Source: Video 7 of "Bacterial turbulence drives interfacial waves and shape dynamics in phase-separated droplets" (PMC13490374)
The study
The authors enclose dense suspensions of motile E. coli (strain BW25113) in dextran-rich droplets, formed by liquid-liquid phase separation in a polyethylene glycol (PEG)/dextran mixture. The bacteria partition into the dextran-rich phase. The authors compare droplets with no bacteria, a lower and a higher bacterial density, using confocal imaging, simulation and theory.

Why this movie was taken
It belongs to the high-bacterial-density condition (200 µL PEG-rich phase, 10 µL dextran-rich phase, 8 µL bacterial suspension; bacteria fill about 34 ± 3% of the droplet volume). It is a spinning-disk confocal recording shown as a single 3D view from the top inside a drawn box, with x, y, z axes at lower left. Grayscale is fluorescein-labelled dextran, so bright means dextran-rich phase; the bacteria are not described as separately labelled. The dark surroundings are the PEG-rich phase. A text card opens the file. A clock in seconds is printed at upper left (281.2 s in the last frame); the frame interval is not known. Scale bar 20 µm.

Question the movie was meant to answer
What do the shape and surface of a droplet do over time when it holds a high density of swimming bacteria?

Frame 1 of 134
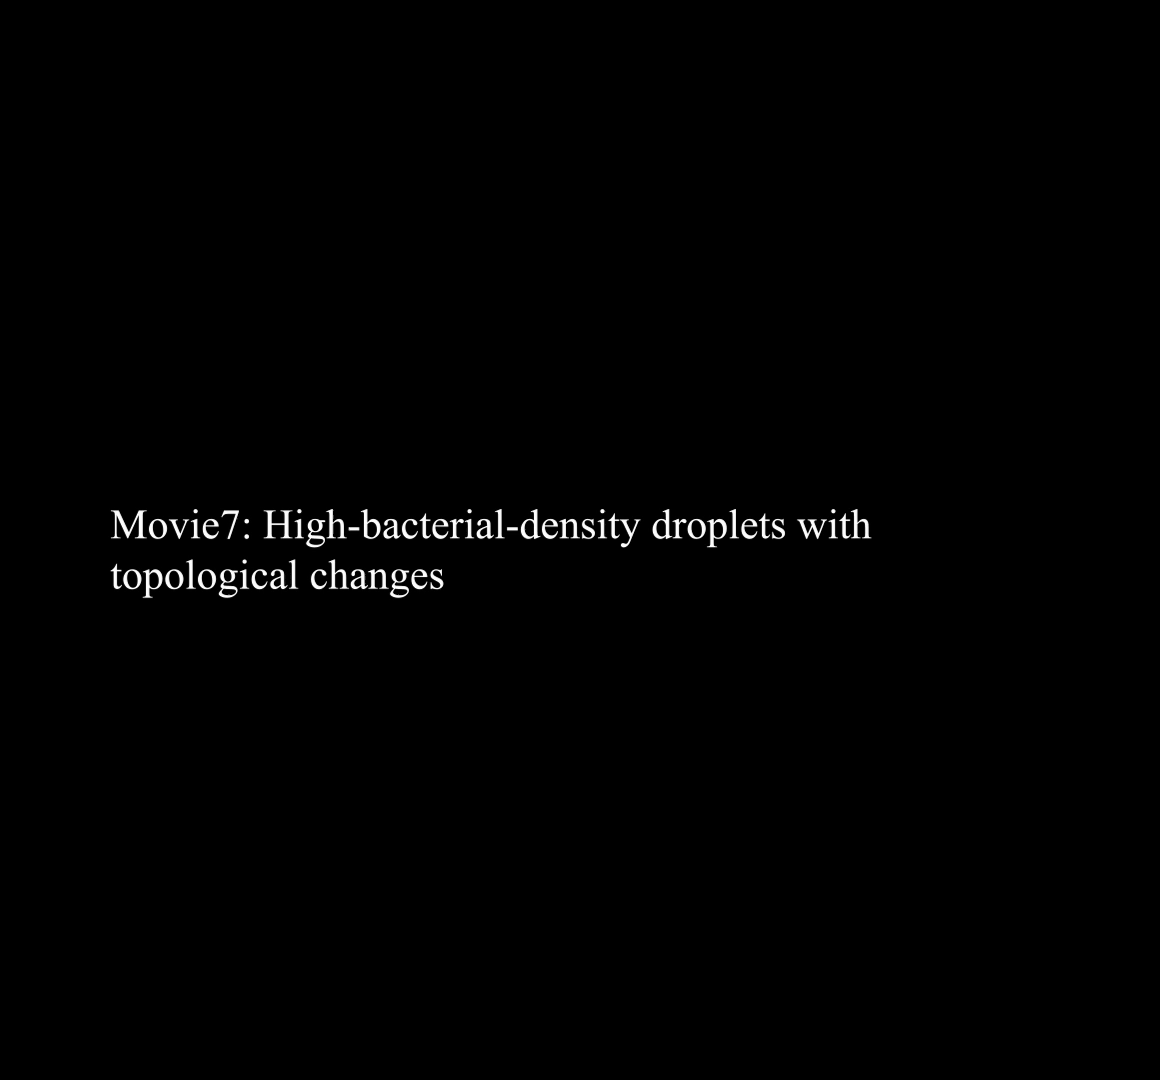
The system is a crowd of swimming E. coli held inside a soft liquid container. Each cell turns rotary flagellar motors, powered by ion flow across its membrane, and the bundled flagella push the rod-shaped body forward with a thrust that other work puts at around half a piconewton. The bacteria partition into the dextran-rich phase, so they swim inside the droplet and press on its boundary with the PEG-rich phase. In PEG/dextran mixtures the interfacial tension is typically very low, so a few cells pushing together can plausibly deform a surface that tension would otherwise round into a sphere. At about 34% of the droplet volume, the cells are also crowded enough that they probably align and drive collective flows, as dense bacterial suspensions do elsewhere.

The experiment sets this activity against surface tension: does the droplet stay one smooth body, or does it fluctuate, stretch, split, merge or develop holes? Fluorescein-dextran reports the droplet phase, so bacterial action will have to be inferred largely from droplet shape.

No droplet is visible yet. This frame is only a title card announcing "topological changes", which names the expected outcome without showing it, so the starting state remains unknown.

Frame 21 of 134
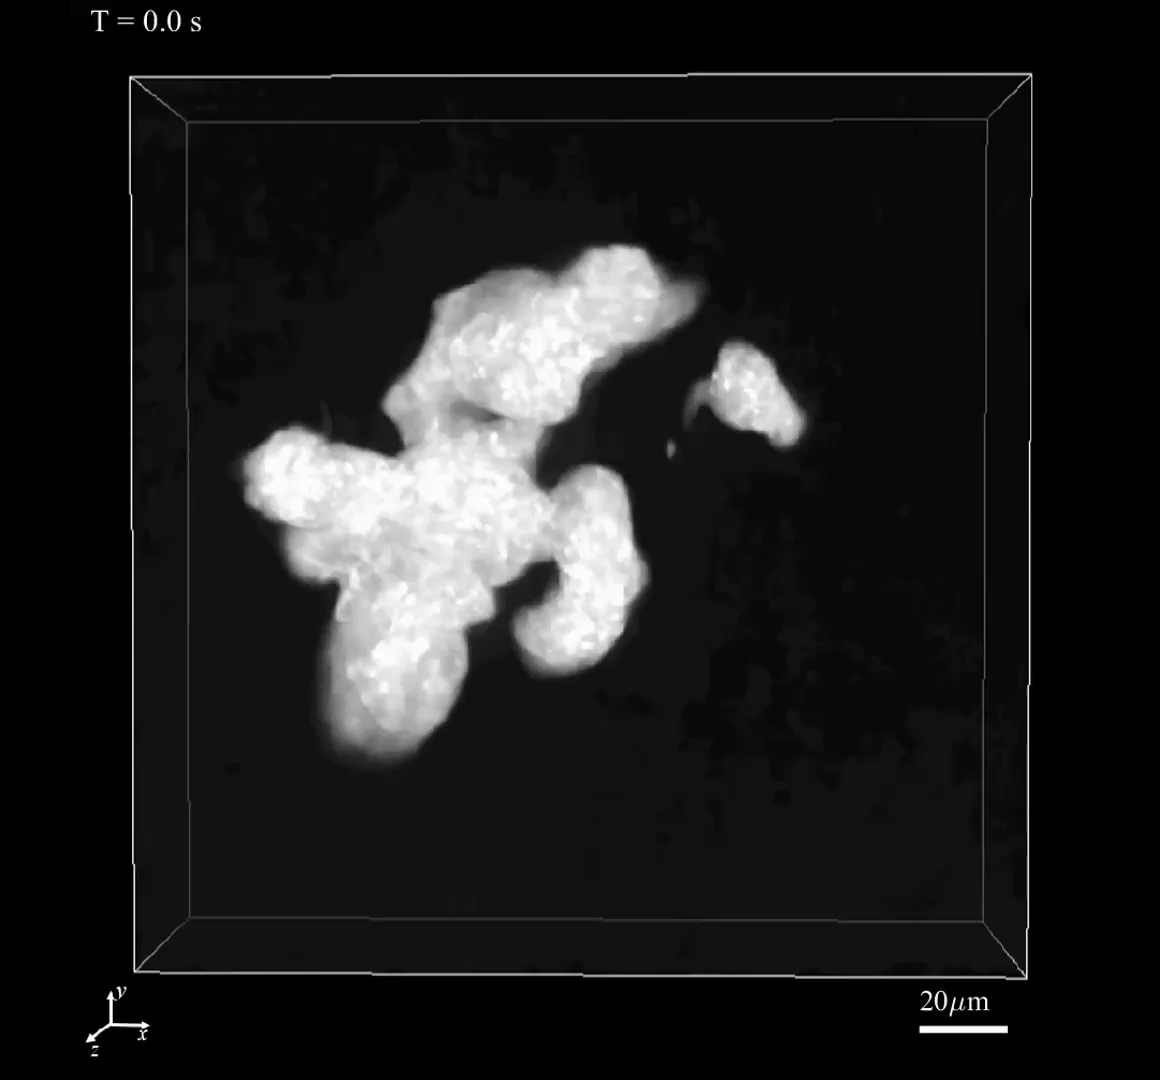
The bacteria are apparently holding their droplet far from the sphere that interfacial tension alone would favour. At the clock's zero the dextran-rich phase is already a branched body roughly 130 µm long, with blunt lobes and a hooked arm about 20 µm wide joined to the centre by a narrow neck. Each arm is many cell lengths across, so groups of swimmers pushing the same way, rather than single cells, probably extend them. Incomplete merging of droplets could also leave such a shape, and one moment cannot separate the two.

The fine mottling of fluorescein-dextran probably reflects crowded cells excluding dextran.

Between the upper lobe and the centre, a dim slit lies between two bridges. Even its darkest point is about four times brighter than the PEG-rich phase, so it is only a weak hole candidate, and lobes overlapping in depth could mimic one. A smaller droplet nearby carries a thin tail, with a speck beside it, which suggests a stretched thread that broke, but no break has been seen.

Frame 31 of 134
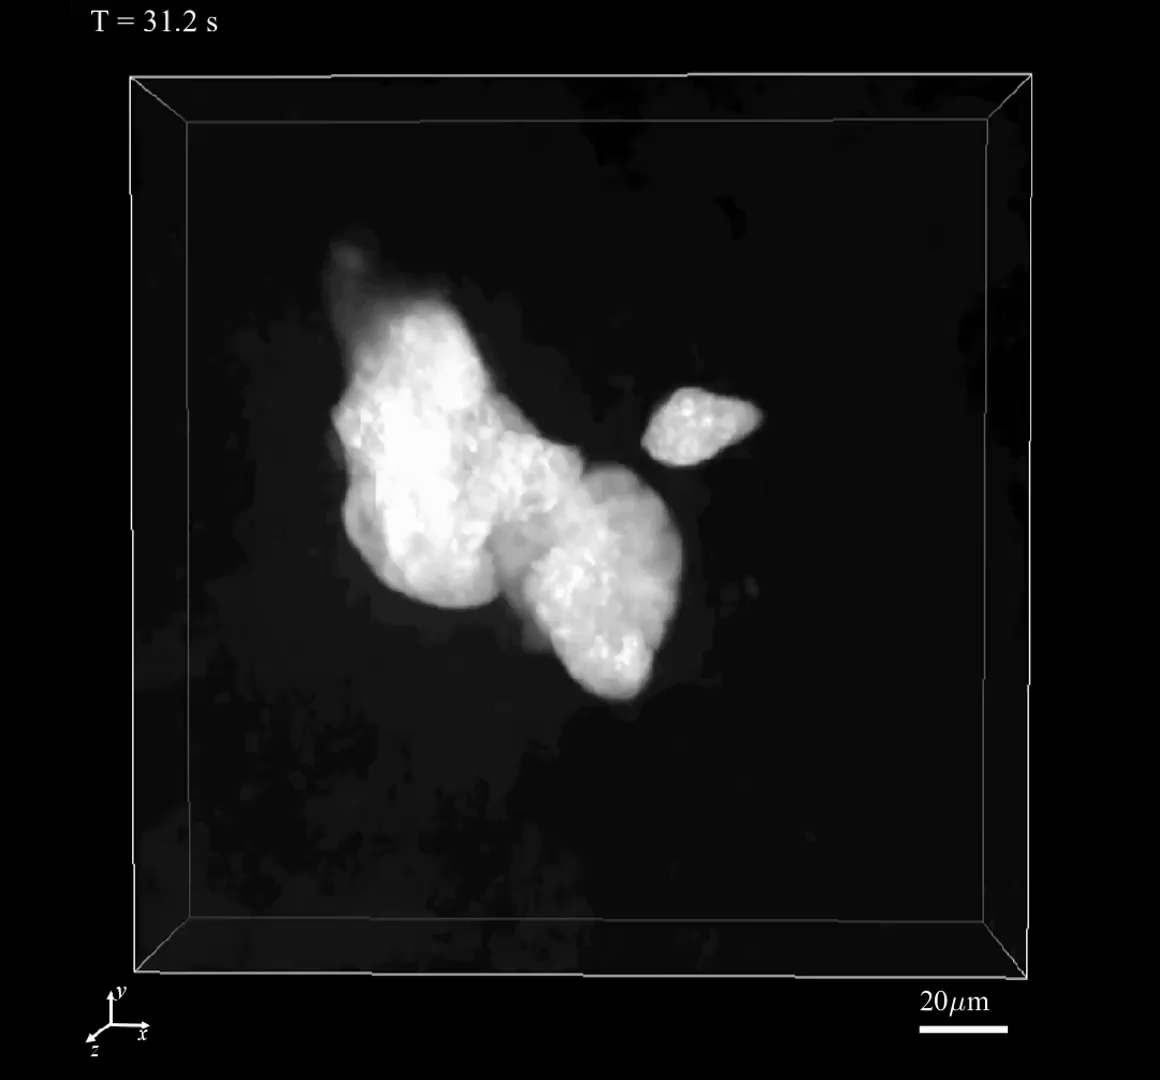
The bacteria keep remaking the droplet faster than interfacial tension can round it. Within about 31 s the branched body put out a lobe on a thin neck, sprouted pointed arms, gathered into blunt masses, drew into a nearly round body 70 to 78 µm across at 25 s, then stretched again into two lobes joined by a bridge. This return to an elongated shape weakens the incomplete-merging explanation: passive coalescence should only relax toward a sphere. Lobes shifted by tens of micrometres in about 6 s, several micrometres per second. That is well below the roughly 30 µm/s of a free healthy E. coli (PMC3917375), as expected if crowded groups must push a viscous boundary, although reversals between images would also lower the apparent speed. Groups of aligned cells probably drive this by collective flow, then lose order and reorient.

The masses at 18.8 s looked nearly separate, but dim dextran fills the seam between them, so they were probably still one body. Beside them a faint, wavy thread about 25 µm long extended into the PEG-rich phase; it was gone 6 s later. The earlier candidate hole did not persist recognisably, so its status stays open. The smaller droplet stays apart while turning and reshaping, so its own bacteria are probably active too.

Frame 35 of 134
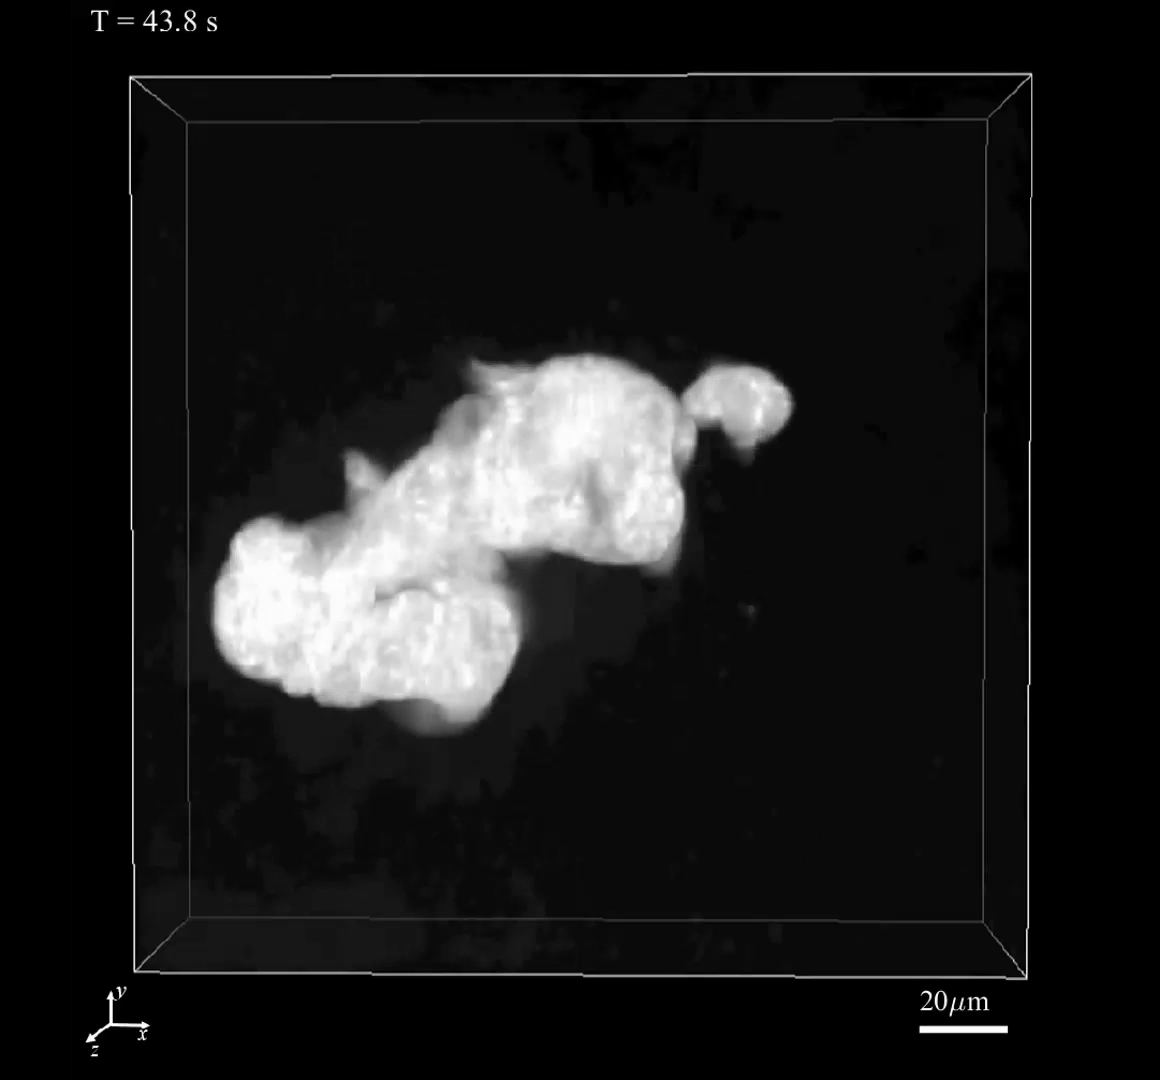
The bacteria keep switching the droplet between extension and collapse, with no lasting axis. By 37.5 s the two-lobed body had become a column roughly 100 µm long, with two side fingers, the shorter one joined by a pinched neck. About 6 s later both fingers were gone as distinct arms and the body lay obliquely as linked, folded masses with short spikes. *E. coli* are pushers, driving fluid outward along their long axis, so aligned groups probably stretch the dextran-rich phase lengthwise. When a group turns or loses order, tension and competing flows can reabsorb its arm. Fingers over 10 µm wide again suggest collective thrust; the finest spikes could come from a few cells.

The smaller droplet, separate until now, meets the main body at a narrow, beak-like point. This may be the start of fusion, but contact in projection could hide a gap in depth. The dark slit between the lower folds is likewise either a hole or a groove.

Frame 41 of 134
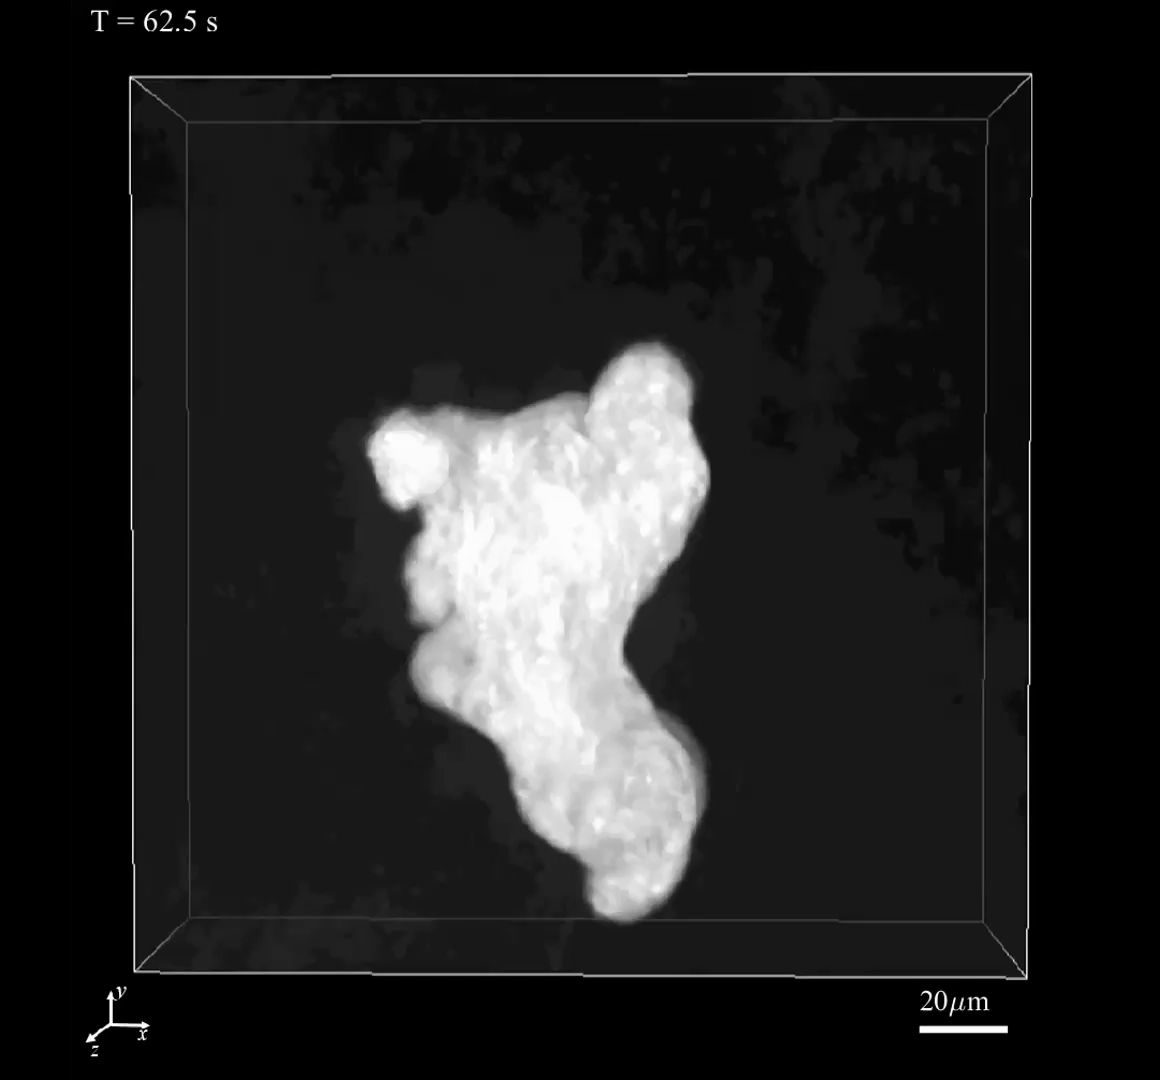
The smaller droplet probably fused with the main one, joining two bacterial populations in a single container. Its beak-like contact had widened into a tapered bridge by 50.0 s, and no separate droplet remains at 56.2 or 62.5 s, although one hidden in depth cannot be excluded. Bacterial stirring probably brought the surfaces together, and interfacial tension then favoured widening the neck.

The swimmers did not let the merged body round up. It folded into overlapping layers about 85 µm across, then within 6 s stretched to about 130 µm, with a narrowed waist and blunt side lobes. Dim lower folds show that part of the compact stage was bending in depth, so the "collapse" I described earlier may partly have been reorientation.

Fluorescein-dextran now shows streaks along the trunk, but the grain already ran in this same direction of the image at 50.0 s, when the body lay across it. The streaks are therefore probably set largely by the imaging and do not show how the cells are aligned; lengthwise alignment remains plausible from the stretched shape alone. The slit between the lower folds did not persist, so a transient groove is likelier than a lasting hole.

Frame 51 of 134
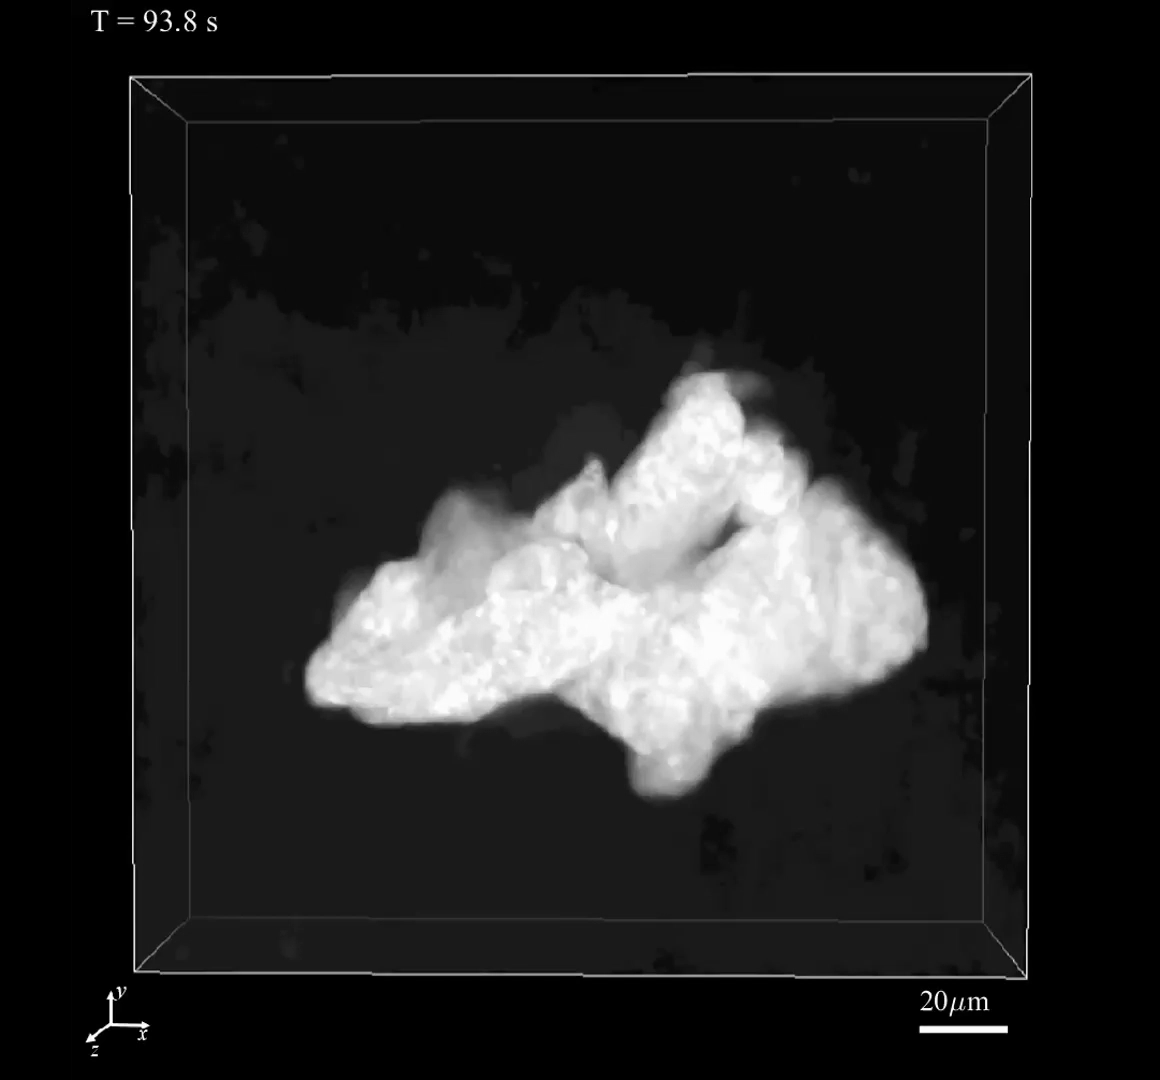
The bacteria keep the fused droplet in continual folding and restretching, and its long axis has now swung by roughly a right angle. The lengthwise trunk bent into a hook by 68.8 s, shortened with a side finger at 75.0 s, and by 81.2 s a deep cleft separated a thick arm from the lower mass. The cleft had closed by 87.5 s, probably because the facing surfaces met and merged, though folding over in depth could also hide it. The body then widened from about 82 to 141 µm in 6 s. One end advanced about 39 µm (6 µm/s) and the other about 20 µm (3 µm/s), so if pushers realigned along a new axis, their drive was uneven or the whole body also shifted.

An arm now arches over the body and encloses a hollow. Its floor is dim dextran, and even its darkest corner stays nearly three times brighter than the PEG-rich phase, so it is probably a groove rather than a real hole. If the arm's tip has fused with the body, bending and fusion would have made a handle without puncturing the droplet. No piece has clearly broken off.

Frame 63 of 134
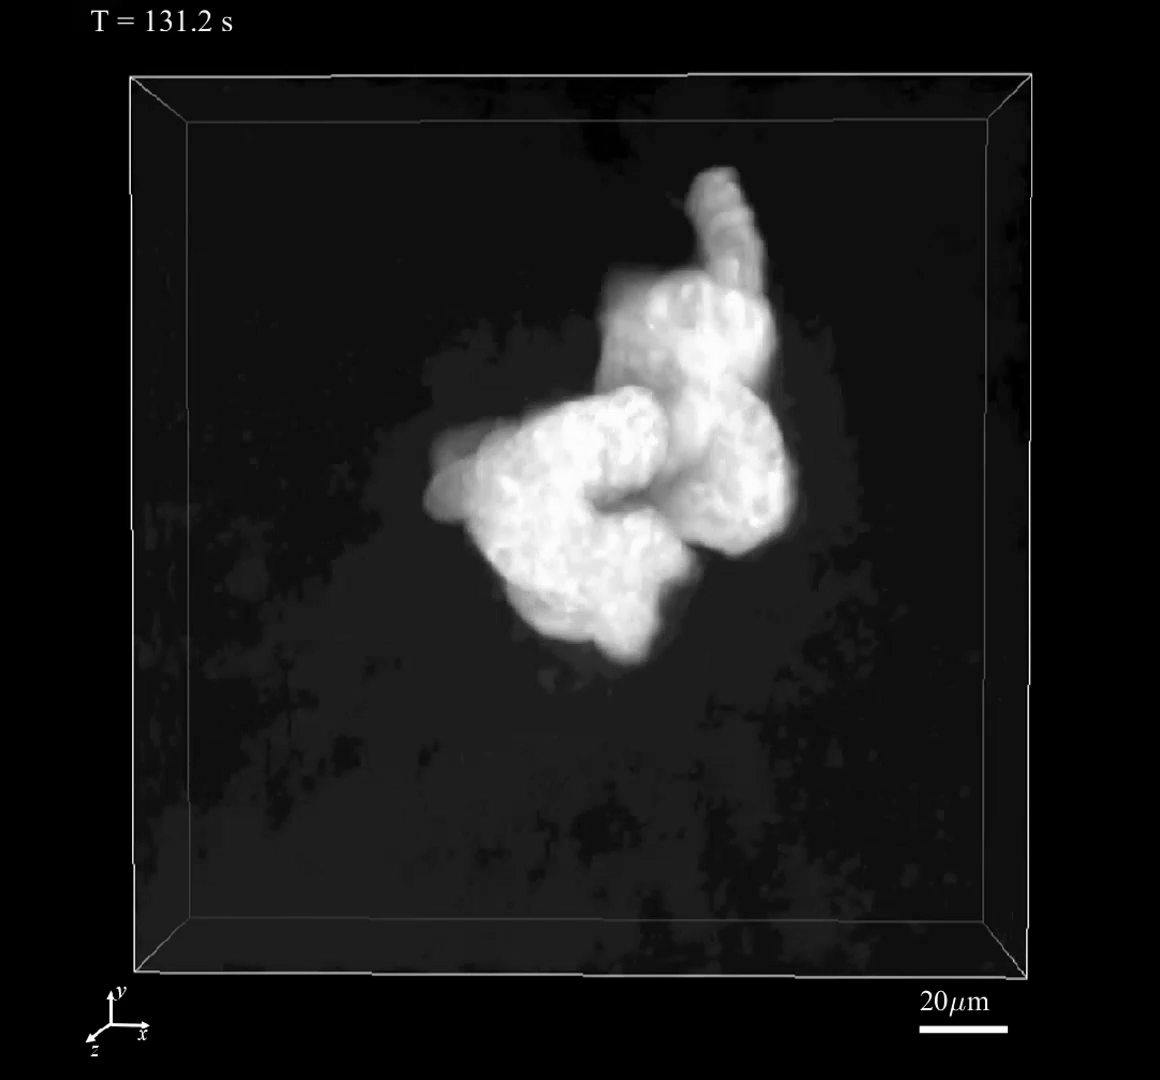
The bacteria now draw the droplet into necks thin enough that connections may be breaking and re-forming. By 100.0 s the arched arm and its hollow had gone, leaving an outer lobe and a bud tethered by a strand only a few micrometres wide. If the arch was a true handle, stretching probably severed it, though unfolding in depth could also explain its loss. The right side was thick again at 106.2 s, so dextran and cells either flowed back through the strand or the lobes re-fused.

A curved ribbon about 40 µm long then lay beside the upper lobe, apparently detached along most of its length. By 112.5 s it was no longer distinct, probably reabsorbed.

After splaying into arms, the body gathered into overlapping domes by 125.0 s, then sent out a finger about 25 µm long within 6 s, at least 4 µm/s if newly extended. That width, about 10 µm, suggests a group of swimmers advancing together. The current C-shaped notch has a dim dextran floor, so it is probably a fold.

